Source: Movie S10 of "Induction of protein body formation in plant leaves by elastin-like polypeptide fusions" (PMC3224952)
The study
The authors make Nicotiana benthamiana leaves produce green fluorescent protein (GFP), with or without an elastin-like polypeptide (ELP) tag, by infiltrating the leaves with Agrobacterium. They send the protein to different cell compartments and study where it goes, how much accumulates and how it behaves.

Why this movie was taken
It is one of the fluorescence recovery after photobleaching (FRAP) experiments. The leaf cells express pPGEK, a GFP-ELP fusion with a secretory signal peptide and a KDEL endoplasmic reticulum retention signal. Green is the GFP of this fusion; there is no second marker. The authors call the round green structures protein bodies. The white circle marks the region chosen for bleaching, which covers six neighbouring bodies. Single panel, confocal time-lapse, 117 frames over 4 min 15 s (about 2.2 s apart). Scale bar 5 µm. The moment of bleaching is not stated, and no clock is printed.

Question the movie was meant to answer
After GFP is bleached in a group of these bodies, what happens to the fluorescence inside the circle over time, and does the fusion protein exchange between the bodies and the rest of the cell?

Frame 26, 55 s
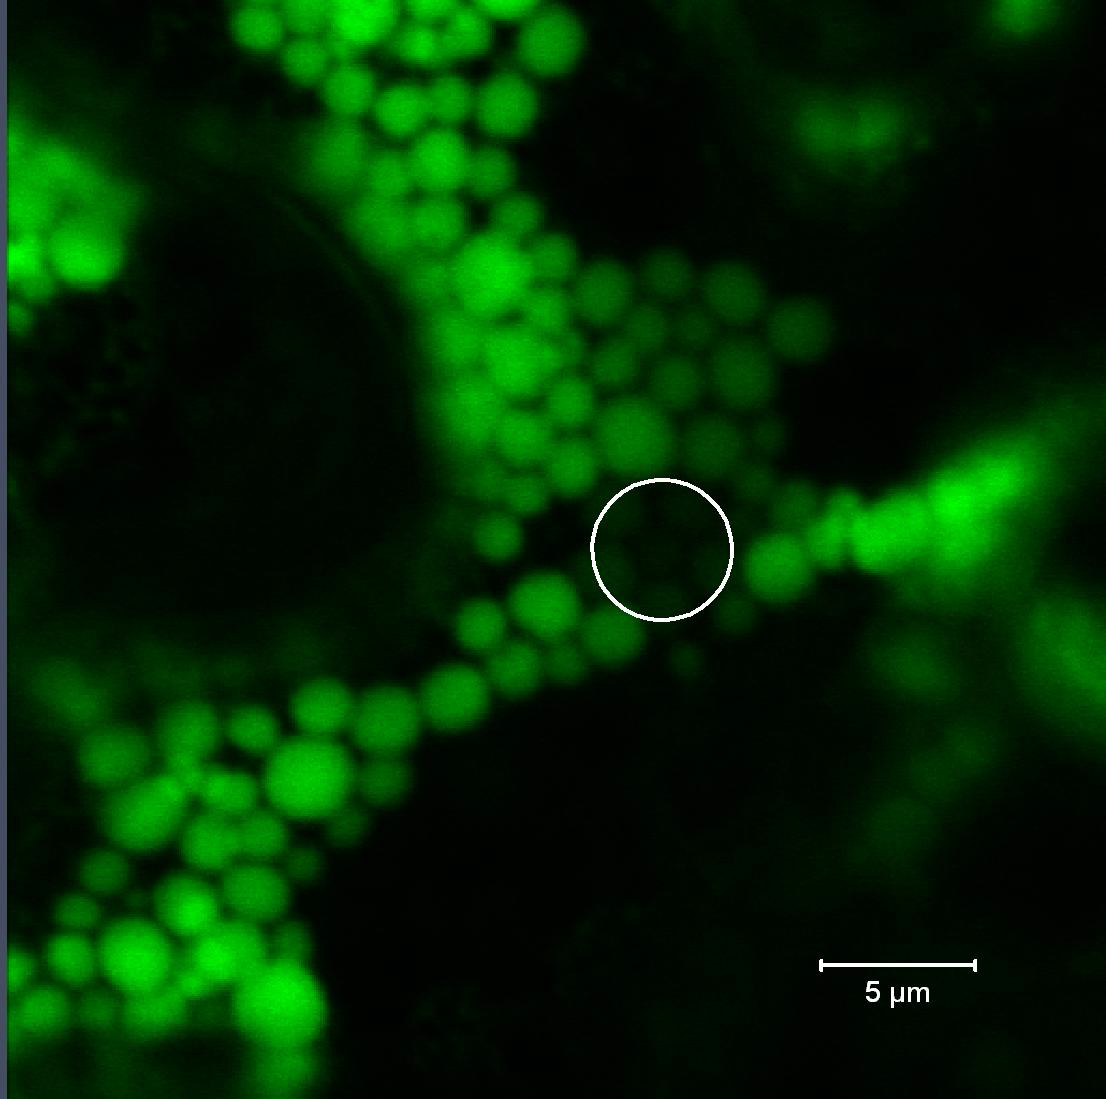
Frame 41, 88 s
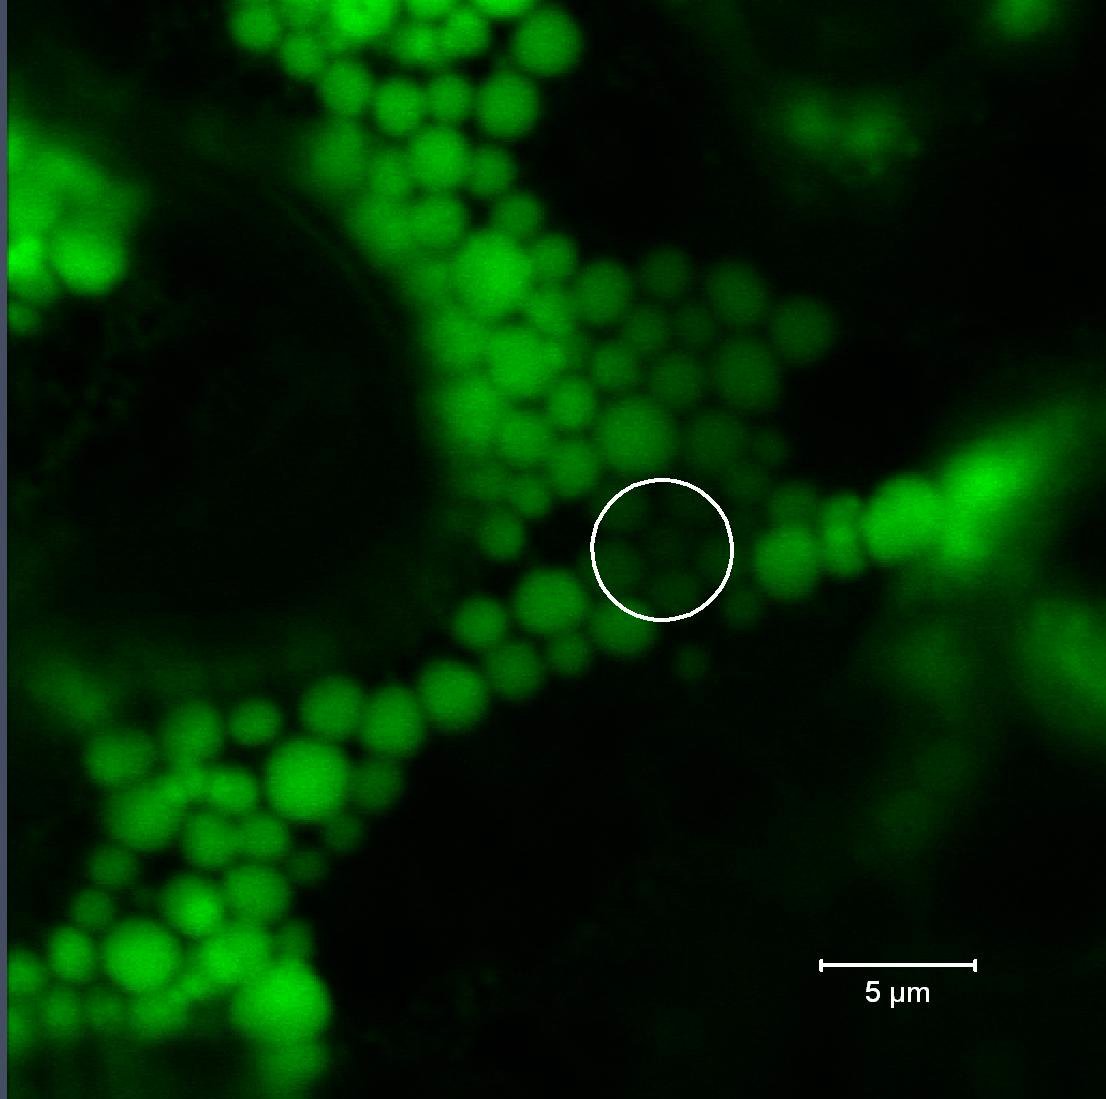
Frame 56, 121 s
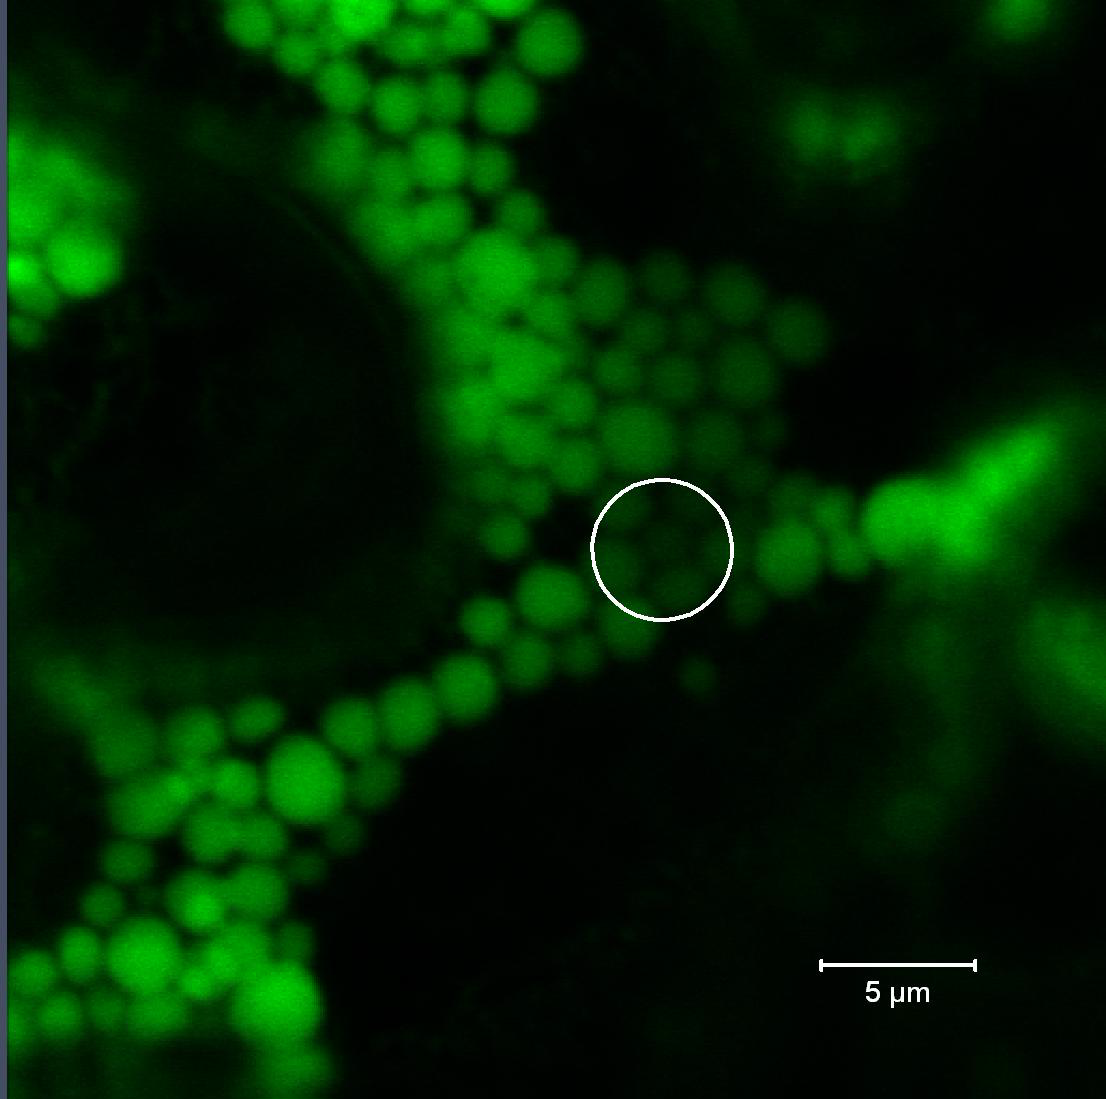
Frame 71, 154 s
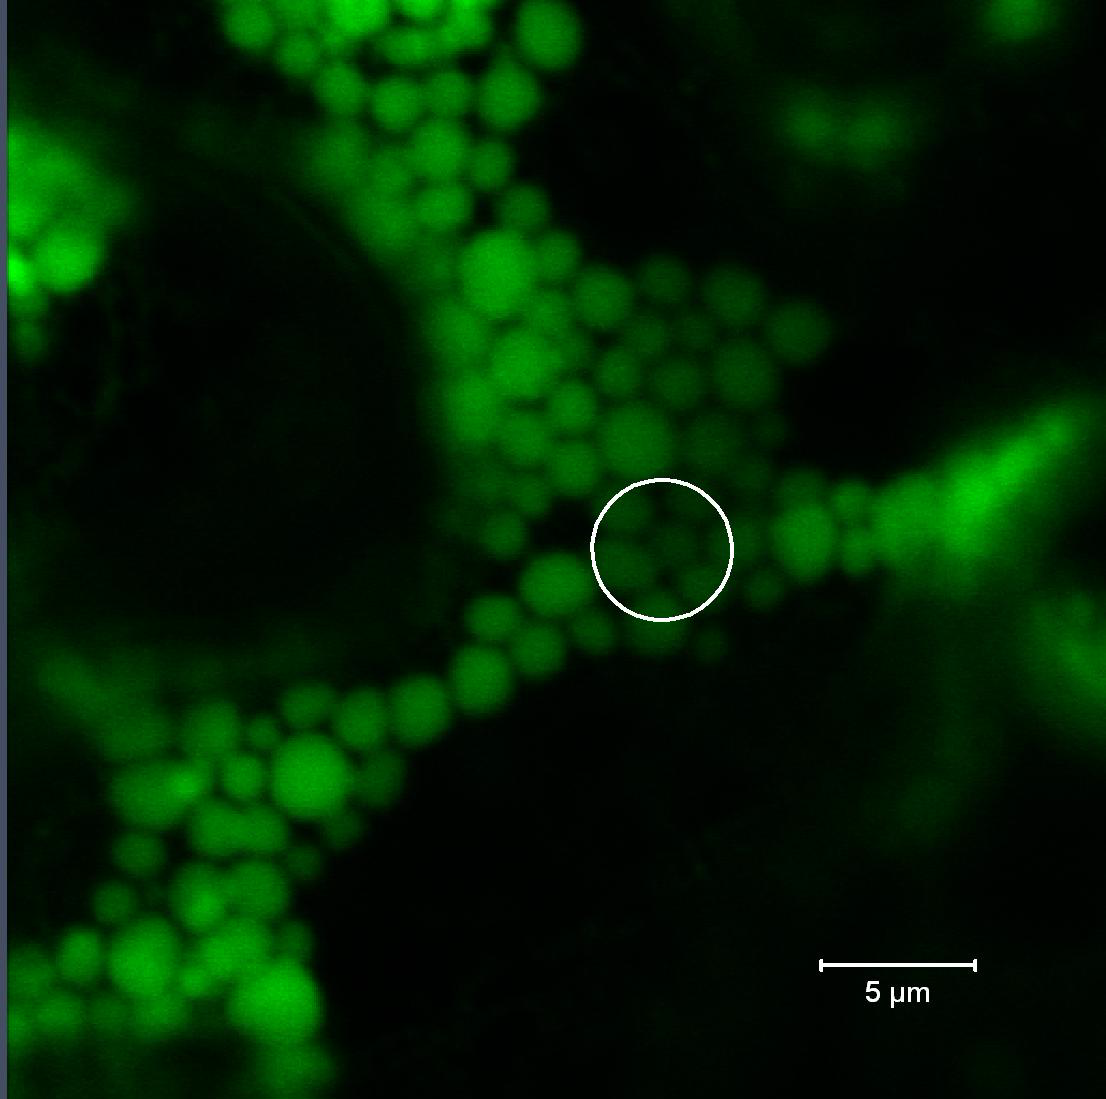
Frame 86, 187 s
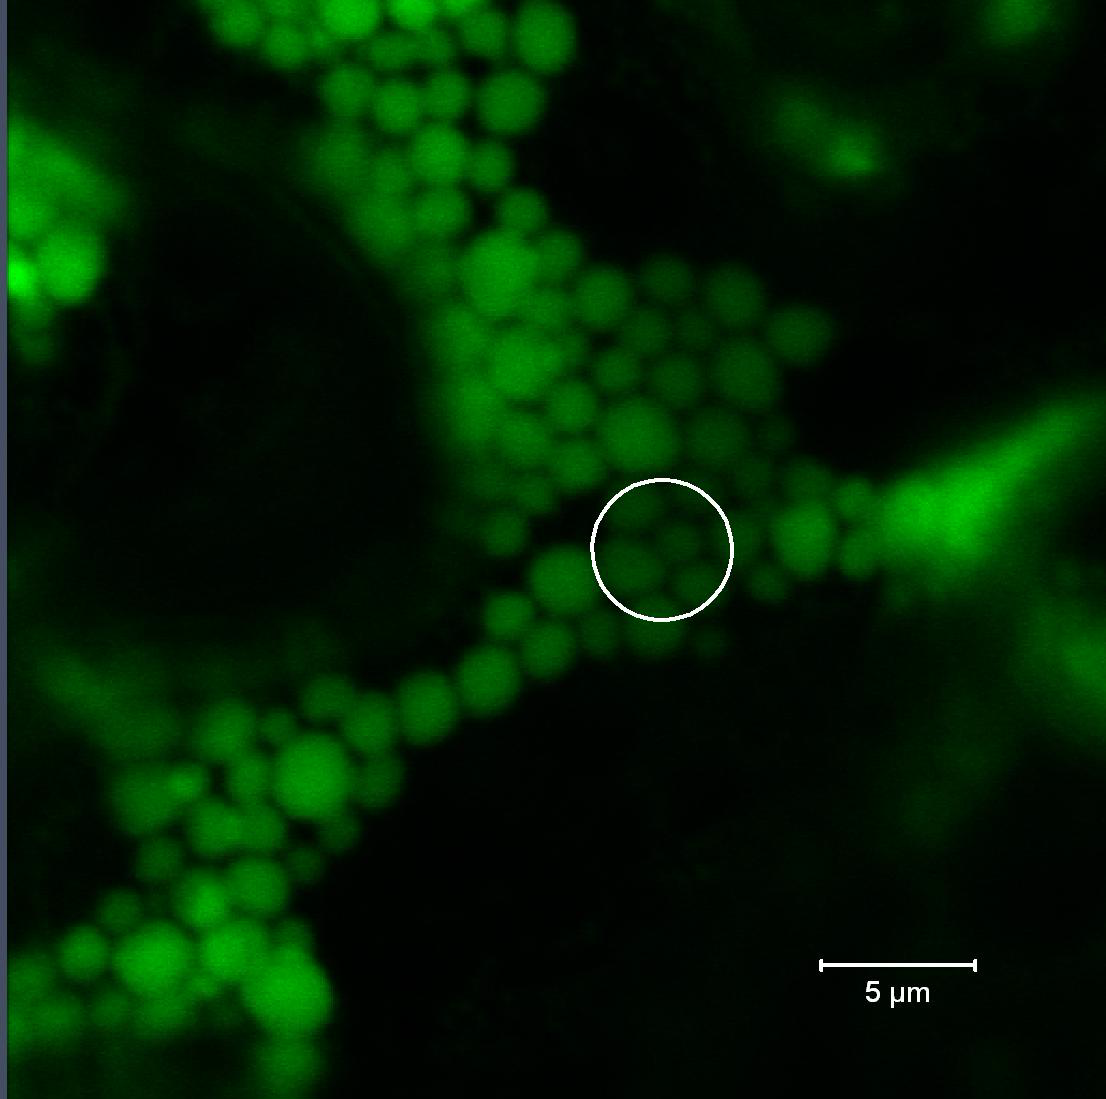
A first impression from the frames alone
An unbleached body touching the bleached group dims until it nearly matches them, while the chain body behind it stays brighter. At 64 s this body is clearly brighter than the bleached bodies and close to its chain neighbours. Notes 5 and 6 record an extra loss of about a fifth over 88-121 s, and by 154 s it is hardly brighter than the bleached bodies beside it. The next chain bodies, with fewer bleached contacts, stay visibly brighter. Donor loss alongside acceptor gain is what direct or short-range exchange would give, and a rise in the bleached bodies alone does not show it. Inference: contact or a short shared ER link may let protein pass locally. A move out of focus as the body slides under the group is a serious alternative.

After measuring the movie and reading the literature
Neighbour dims, but the cause is unresolved
One body beside the bleached group fades about a fifth more than most others for about a minute, but it did not fade when steady transfer should have been strongest, and one body in one plane cannot separate protein passing out from a change of position or shape.

The tests that would decide this, a z-stack and photoconversion of one body of a touching pair, cannot be run. The finding rests on 1 body in 1 movie.

The dimming is real and unusual. Body D falls to 0.66 of its brightness from frame 31 to 71, the largest loss of 16 named bodies; the field median is 0.80. None of the 15 other named bodies has so large a corrected drop in any 30 frames. Its summed in-plane intensity falls too.

The description needs correcting. D lost 27% at the bleach step. It was already against the bleached bodies at frame 15. Slightly more than half the later closing of the gap comes from bleached bodies rising. Chain body U was brighter from the start, and the small chain body A3 was no brighter than D at frame 71.

Transfer at a constant rate is contradicted. Rates fitted to the later loss predict a loss of 17-29 units over frames 16-31; D gained 4 while B2 and B3 gained 22 and 25. Mock transfer in 6 bodies shows the test would see such a loss. U, as near a bleached body, loses no more than the field. D later recovers to the field average. A link formed at about frame 35 is not excluded.

Movement is a narrow lead, at about 45% against 40% for transfer. D slides, elongates and leaves U as it dims. But edges soften little, area grows about 12%, and my count of 8 of 69 equally dimming far bodies shrank to about 2 on inspection, the rest being poor tracks. The cause is therefore untested.

In the other movies there is no clear repeat, 0 of 2. S9 has extra fading near the bleached body, partly present before the bleach. In S11, 7 of 10 nearby bodies lose 4-13%, which stray bleaching could give. S10 also shows a weak distance trend early (rho 0.35, frames 14-31). These run toward local loss without proving it.

The source paper reports recovery and suggests connections; the passages read and Figures 4, 5 and 7 contain no donor measurement. A 2016 paper, PMC4876836, already shows exchange between ELP bodies, with small green drops in neighbours, by direct passage or ER connections. The general biology is known. What is left is a delayed, reversible dip in 1 body, with its cause open.

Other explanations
1. D gave protein to the bleached group by contact or a short ER link, starting or speeding up at about frame 35: about 40%. FOR: D has the largest drop of 16 named bodies and ends level with the bleached bodies (63 against 55-68 raw); its in-plane sum falls; exchange between GFP-ELP bodies is published. AGAINST: constant-rate transfer fails; U is as near to B2 (60-76 px) yet loses 0.82; 9 bodies 75-140 px from the circle centre have a median ratio of 0.82 against 0.79-0.80 far away (that set includes one evident mistrack and bodies gaining after part-bleaching). D's 26-unit fall is well below the summed rise of about 130 units in 4 bleached bodies, so it cannot be the main donor; volumes are unknown. Depth change early on could hide D's true course.
2. Part-bleached D shared the local pool: about 10%. It explains the low start, not the delay. The 27% step may be stray bleaching or very fast exchange; PMC4876836 reports a sudden small drop in neighbours and suggests the latter.
3. Imaging bleach alone: about 5%; gives a fall to about 0.80 only.
Splicing, saturation and lateral drift: rejected. The only jump in frame difference is at frames 10-11; D's core stays at about 113 or less afterwards; D was tracked.

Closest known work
PMC4876836, Protein Bodies in Leaves Exchange Contents through the Endoplasmic Reticulum, 2016 (opened by passages). Same: photoconverted GFP-ELP spreads to neighbouring and distant bodies while green recovers at the irradiated site in about 2 min; for ELP, a sudden minor green drop in neighbours on irradiation; for HFBI, gradual green loss in neighbours as red arrives. Its text allows passage directly through bodies or through ER connections, and its title and model favour the ER. Differs: photoconversion, several bodies; not one sliding body with a delayed, reversible dip. What remains new is only that delayed dip in 1 body.
PMC3224952 (source, opened by passages): recovery and possible connections, no donor measurement found.
PMC5425386 (not opened; title and opening only): model of body formation.

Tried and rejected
My earlier control of 8 of 69 far bodies with equal drops is withdrawn as counted: about 2 look clean on inspection; the 69 were not all inspected. Direct blob detection picked up the circle; circle pixels were filled before tracking. Fitted edge widths hinted at softening in D (about 10 to 13 px, frames 46-66) but were unstable in other bodies; the model-free width changes less. Distance dependence as a donor-loss signal: absent in S10 over frames 31-71 (rho 0.07) but weakly present over frames 14-31 (rho 0.35) and 14-114 (0.25), which runs toward local loss. In S9 partial rho is 0.39-0.44 after the bleach and 0.22 before it. S11 ratios near the target 0.87-0.98, two at 1.09; the target 0.36.

